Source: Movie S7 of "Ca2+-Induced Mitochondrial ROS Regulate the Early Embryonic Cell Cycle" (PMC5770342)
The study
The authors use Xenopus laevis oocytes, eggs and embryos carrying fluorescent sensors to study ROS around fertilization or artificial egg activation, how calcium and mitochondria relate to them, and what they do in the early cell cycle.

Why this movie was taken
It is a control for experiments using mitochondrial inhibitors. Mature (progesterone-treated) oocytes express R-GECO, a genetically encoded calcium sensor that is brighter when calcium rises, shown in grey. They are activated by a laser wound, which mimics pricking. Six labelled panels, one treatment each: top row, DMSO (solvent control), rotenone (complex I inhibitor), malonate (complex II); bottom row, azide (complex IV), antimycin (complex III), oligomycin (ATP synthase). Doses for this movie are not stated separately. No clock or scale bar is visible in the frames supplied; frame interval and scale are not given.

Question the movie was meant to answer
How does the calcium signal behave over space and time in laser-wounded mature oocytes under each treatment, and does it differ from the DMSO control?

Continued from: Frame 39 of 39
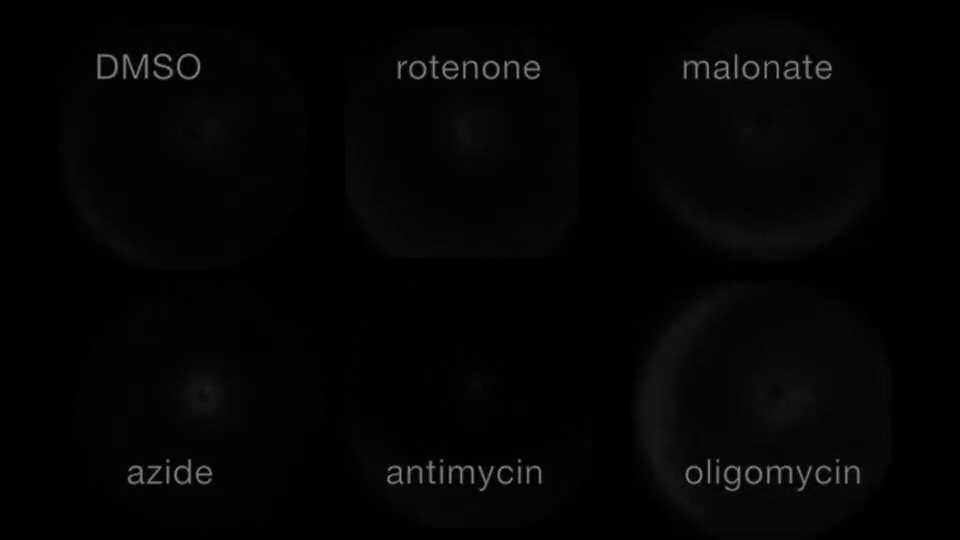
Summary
Mature Xenopus oocytes keep calcium in the ER, and from other work IP3 receptors relay its release from store to store. The movie gives only frame numbers, and each image is held for two frames, so times are relative. By frame 3 each laser-wounded oocyte had a bounded patch of raised calcium around its wound. From frame 3 this spread as a round wave with a crisp front, nearly steady in speed where it stayed in focus, which fits regenerative release better than diffusion from the wound. In the authors' companion movie, oocytes overexpressing an IP3 phosphatase light up only at the wound. Most cells were swept by frame 17; malonate's finished between frames 17 and 21. With the fade-in allowed for, R-GECO was already slipping behind the front in DMSO, rotenone, azide and antimycin by frames 9 to 13, and in all six cells by frame 21, usually centre before margin. Pumping of calcium back into the ER probably explains this, though bleaching may contribute; export is probably minor, since maturation internalises the plasma membrane calcium pump [PMC3227640]. Bright wound halos outlasted the global signal. No second wave appeared by frame 39. The fade-in to about frame 13 and the fade-out from frame 31 hide the resting level and the full recovery.

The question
Partly answered. In every treatment, as in DMSO, calcium rose at the wound (frame 3), crossed the visible surface as one wave (to frame 17, malonate by 21) and then declined. None of the inhibitors visibly prevented ignition, spread or the start of recovery, provided the drugs were acting. Quantitative equality is not shown. Front speed was about 1.5 times DMSO's under azide, 1.2 under antimycin, 1.15 under oligomycin, 1.05 under rotenone and 0.84 under malonate. By frame 29 antimycin's interior had fallen below a tenth of its peak, against about a third in DMSO. With one cell each, and unknown wound sizes, frame intervals and scales, these differences cannot be attributed to the drugs; two untreated oocytes in companion movies themselves differ about 1.4-fold in advance per image. Amplitude cannot be compared reliably.

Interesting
The R-GECO halo at the wound outlasts the wave, most strongly under azide, while antimycin's fades fastest (frames 17 to 29). This could mean continuing entry and different resealing rates. But mCherry, which does not sense calcium, also builds up a halo around a laser wound in a mature oocyte in a companion movie, so part may be thicker or less pigmented cytoplasm. I am confident of the persistence, less of its being calcium, and less still of any drug effect. Test: match wounds, vary external calcium, follow dye entry and divide by a calcium-insensitive reference.

Malonate's small bright spot moves toward its wound, halving its distance between frames 7 and 35, though on a slanting path. This suggests actomyosin contraction, local or part of activation. Sure of the movement, unsure of the cause. Test: track cortical markers, with and without a myosin inhibitor.

A marginal crescent stands out as the interior dims. Under antimycin and malonate a faint band was there before the wave, so paler cortex contributes. Oligomycin's is weak at frame 17, gains about a sixth in brightness from frames 21 to 25 while the interior falls, and then spreads inward; DMSO's rim also brightens between frames 29 and 34. Leftover calcium cleared from the centre outward does not predict this. Contracting pigmented cortex exposing paler cytoplasm fits best; late calcium at the margin is not excluded. Test: image albino oocytes with a ratiometric sensor.

